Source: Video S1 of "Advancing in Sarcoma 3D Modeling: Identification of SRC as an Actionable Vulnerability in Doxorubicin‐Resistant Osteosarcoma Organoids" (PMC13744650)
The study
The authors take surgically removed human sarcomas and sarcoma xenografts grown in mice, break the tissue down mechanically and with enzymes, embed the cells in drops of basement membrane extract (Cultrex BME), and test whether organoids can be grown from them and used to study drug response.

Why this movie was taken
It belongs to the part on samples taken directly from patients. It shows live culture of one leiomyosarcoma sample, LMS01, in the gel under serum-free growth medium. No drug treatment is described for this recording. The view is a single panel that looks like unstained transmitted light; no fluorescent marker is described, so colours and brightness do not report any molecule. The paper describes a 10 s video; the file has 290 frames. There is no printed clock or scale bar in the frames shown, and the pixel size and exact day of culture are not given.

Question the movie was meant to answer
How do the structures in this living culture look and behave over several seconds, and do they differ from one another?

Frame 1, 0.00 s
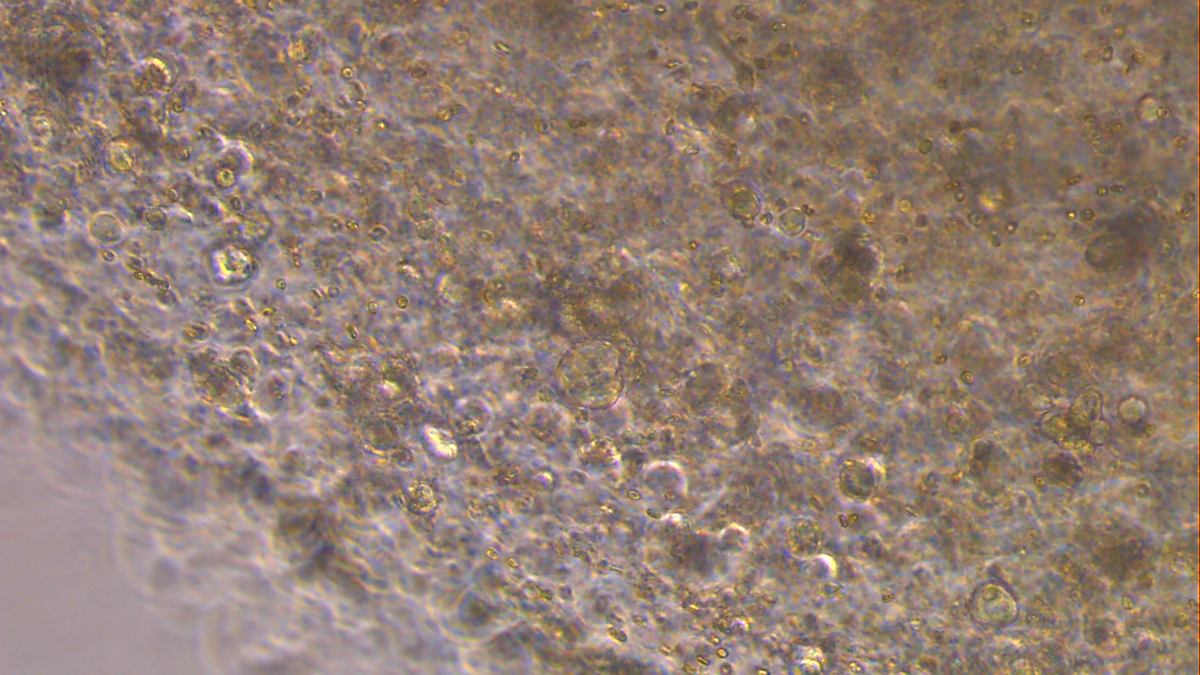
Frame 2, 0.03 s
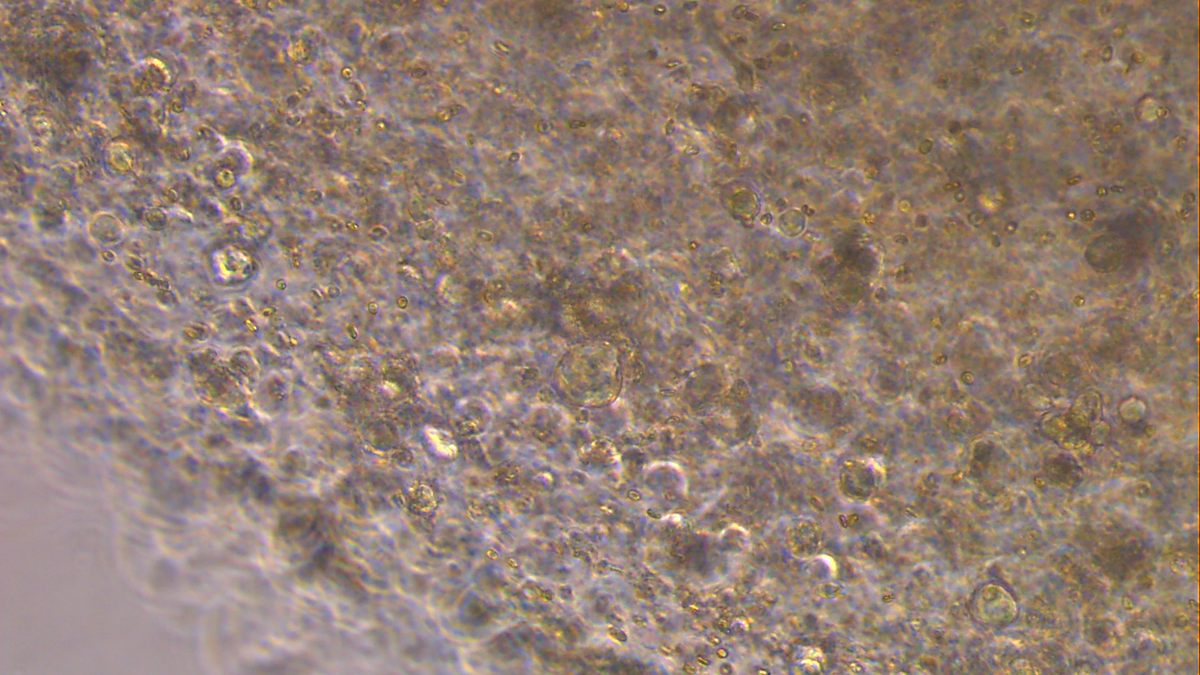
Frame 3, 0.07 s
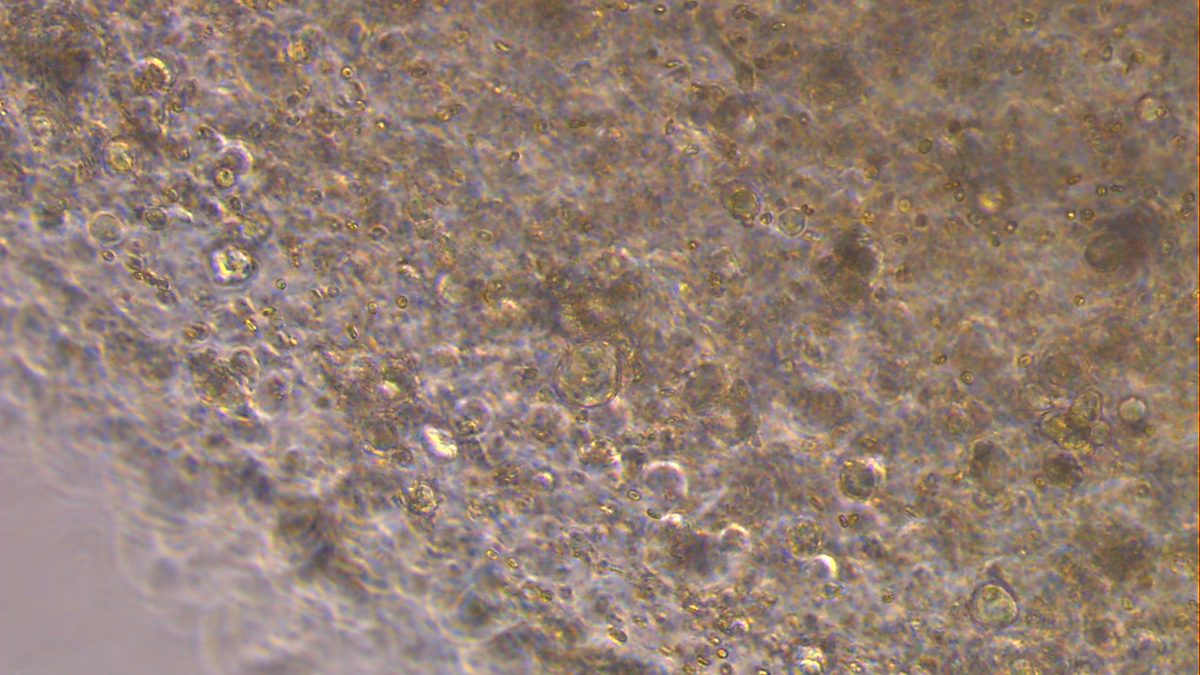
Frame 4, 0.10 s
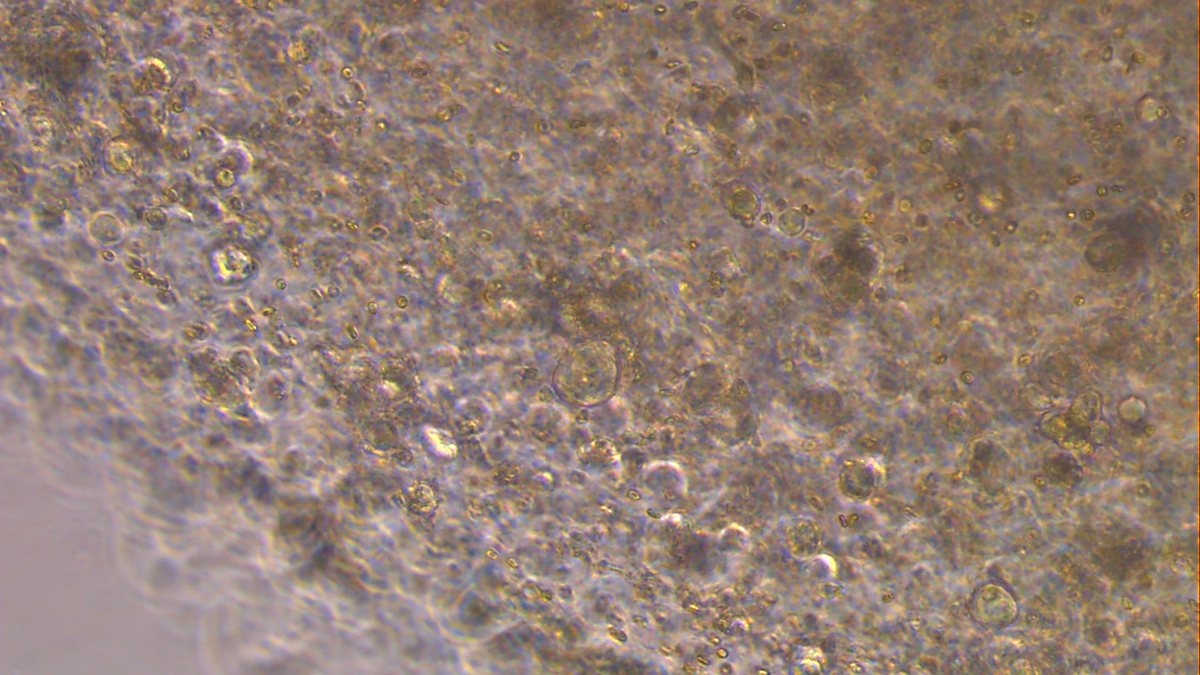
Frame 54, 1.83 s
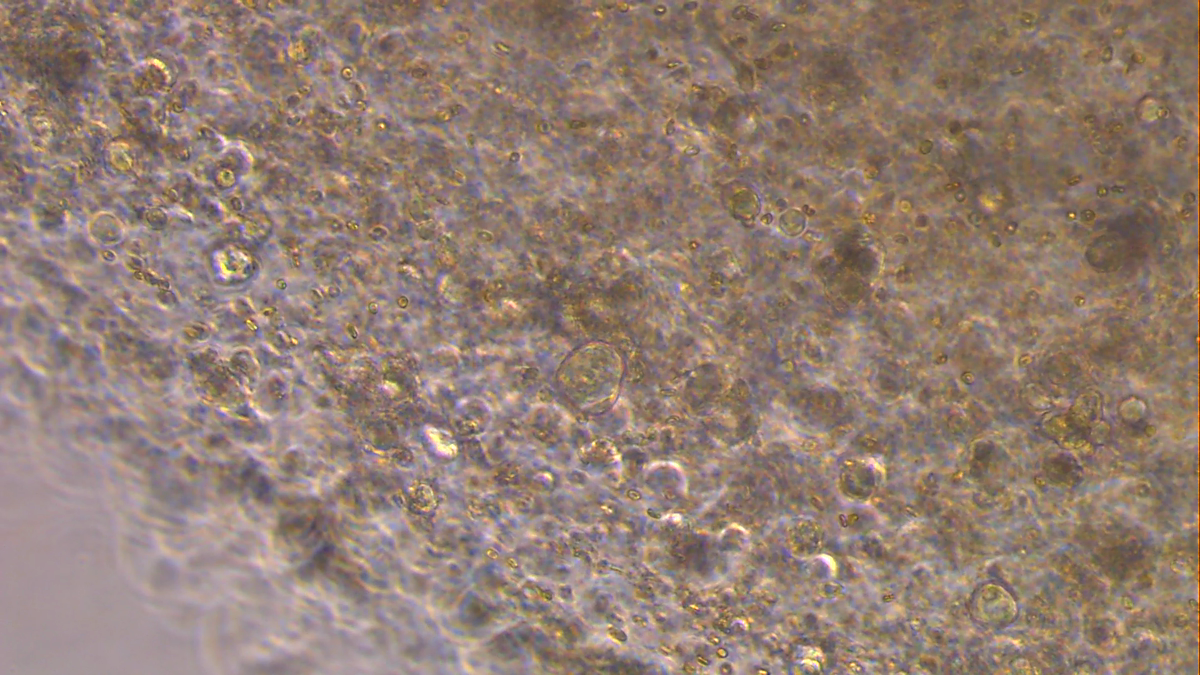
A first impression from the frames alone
The spinner may be non-tumour ciliated epithelium carried over into the leiomyosarcoma culture. Frames: smooth, thin-walled rounded body with contents that keep their arrangement while it turns; no cilia are resolved. Established knowledge: multiciliated epithelium occurs in the airway, oviduct and endometrium, and outward-ciliated human nasal spheroids can spin. Leiomyosarcoma cells are not known for motile cilia. Inference: a small epithelial fragment with cilia facing outward would explain steady spin and poor anchoring. A uterine or lung resection would make this more likely, but the site is not given. If right, motion and viability in such a culture could come from normal tissue, which matters for calling structures tumour organoids and for drug readouts.

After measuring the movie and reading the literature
Rhythmic sarcoma organoid: spinning or squeezing is unsettled
One rounded body in a leiomyosarcoma culture repeats the same motion every 0.98 s, but the movie cannot tell a tumbling ball from a squeezing one, so the idea that it is leftover normal tissue driven by cilia remains possible but untested.

What could not be tested comes first. Nothing available identifies the cells of the moving body: no stain, no sequencing, no resection site (7, 33, 40). Cilia are not seen and could not be at this resolution. The paper's Figure 1 was not among the files provided.

A patient's leiomyosarcoma was digested and grown in gel. In the 10 s recording one rounded body among many still ones moves. The authors call it peristalsis; the first reader called it spinning and suggested ciliated normal epithelium.

The motion is real: one body, about ten cycles, each 0.979 s (4, 15). Granules away from it stay fixed (24), and the 1 Hz signal fades to near background within about one and a half radii of its edge (28). Bulges of its outline travel mainly anticlockwise (27).

Simple spin in the picture plane is ruled out: fine interior texture scores -0.02 where a simulated spinner scores 0.99 (19). That leaves a ball tumbling about a tilted axis, or a body that squeezes or wobbles in place. I first thought two tests favoured the tumbling ball. A stronger control removed that support (39). The interior is closest to a ball turning about an axis in the picture plane (distance 0.103), but a wobbling model (0.126) is as close as a ball tilted by 70 degrees (0.133). The outline beats all 60 random surrogates as an ordered travelling pattern, yet 8 of 60 gain as much from tilting the axis, so it gives no axis. A bright spot inside stays within 2 px (24), which speaks against turning unless it is debris above. I put rotation at about 50%.

If it turns, crawling cells are too slow (established knowledge) and surface cilia are the natural motor; nasal spheroids with cilia outside spin in this way (21). Smooth-muscle organoids from embryonic gut contract every 13-20 s (32), so the 1 s rhythm does not favour muscle. The medium contains factors used for epithelial organoids (7, 40), and normal organoids overgrow lung-tumour cultures (29). These make carried-over epithelium plausible, not shown.

The paper reports two moving organoids for at least 48 h (3); its Discussion turns this into 'functional' movement in 'several' structures (10). Its figure samples every 2 s (3), almost exactly two cycles, which hides the cycle.

Spinning ciliated spheroids and normal-cell carry-over are each known. Their combination in a sarcoma culture did not turn up in my searches and is not proved by this movie. A surface bead that does or does not circulate, high-speed imaging of the rim, and acetylated tubulin, EpCAM and desmin staining with sequencing of a picked mover would decide.

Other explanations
1. Contraction or travelling deformation of muscle-like or tumour cells (the authors' peristalsis), 0.40. For: indented outline; area CV 3.3% by the cleaner trace (27) and 6.5% by the poorer one (15); the interior spot does not circulate (24); wave/wobble models reach the fit of a tilted spinner (39). Against: embryonic gut smooth-muscle/ICC organoids contract every 13-20 s (PMC12373395, 32); weak motion of surrounding gel (28), which a free body predicts better.
2. Cyst with inward cilia, whose stirred contents or wall wobble give the motion, 0.12. For: cystic structures in this sample (3); fast interior change. Against: the outer outline itself shifts by pixels each cycle. This too would mean carried-over ciliated epithelium, without spinning.
3. Ciliated tumour cells or another motile body, 0.10. For: would explain free rotation. Against: unusual for leiomyosarcoma; no infection reported.
4. Vibration, focus cycling or codec loop, <0.02. Against: fixed neighbours (24), 1 Hz power confined to one body (28).
5. Collective rotation by cell crawling, <0.02: too fast (established knowledge).

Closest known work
Nearest: PMC5364668 (opened, 21): healthy human nasal explant spheroids with cilia outside either spin around their own axis or beat without rotating. Same: small rounded rhythmic body. Differs: known ciliated source, culture medium rather than gel, no tumour. Left as new: only the possibility that the same thing occurs in a leiomyosarcoma culture and was read as peristalsis; this is not demonstrated.
PMC8616085 (opened, 29): normal organoids commonly overgrow lung-tumour organoid cultures; no motion readout.
PMC9089294 (opened, 22): apical-out airway organoids, scored motile when cilia move them; apical-out growth inside ECM is sporadic.
PMC12373395 (opened, 32): smooth-muscle/ICC organoids contract at 13-20 s intervals.
PMC11714201 (opened, 37): bronchospheres with outward cilia in dilute Matrigel; no rotation passage found.
PMC10762242 (opened, 34): apical-out nasal organoids; the rotation search matched only its reference list, which cites Wijesekara 2022 (rotating airway organoids, not read). PMC10220522 (opened, 38): no rotation passage.
PMC11970545 (search result only, 17): normal-cell overgrowth in breast biopsy organoids.
No paper on spinning or ciliated bodies in a sarcoma culture appeared in ten searches (11, 12, 16-18, 23, 25, 26, 30, 31).

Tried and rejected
In-plane spin: rejected (4, 8, 19 with working positive control). My first claim that two tests agree on a tilted axis: withdrawn after surrogates and six deformation models (39); the single small wave of a check was too weak a rival. Earlier phase-shuffled null (R2 about 0.6, 27) was too easy; spectrum-matched surrogates average 0.82-0.84 at tilts 0-70 deg (39). Mode asymmetry at the rim also failed to favour one tilt (r 28-38: anticlockwise 0.30, clockwise 0.34, nearer tilt 90 than 70; 24). Particle-image velocimetry was zero-biased and inconclusive (15). Interior spot tracking: one spot within 2 px; a second jumped up to 8 px, probably mismatches (24). Flicker search for cilia inconclusive because of 6-9 Hz camera/codec signal (20). One folding run failed on an empty bin (13), redone (15). First outline trace contaminated by static granules (15); the replacement (27) still jumps to an inner edge in phases 0-1 and 22-27. Simulations are hand-tuned and not fitted, so small differences in distance carry little weight.

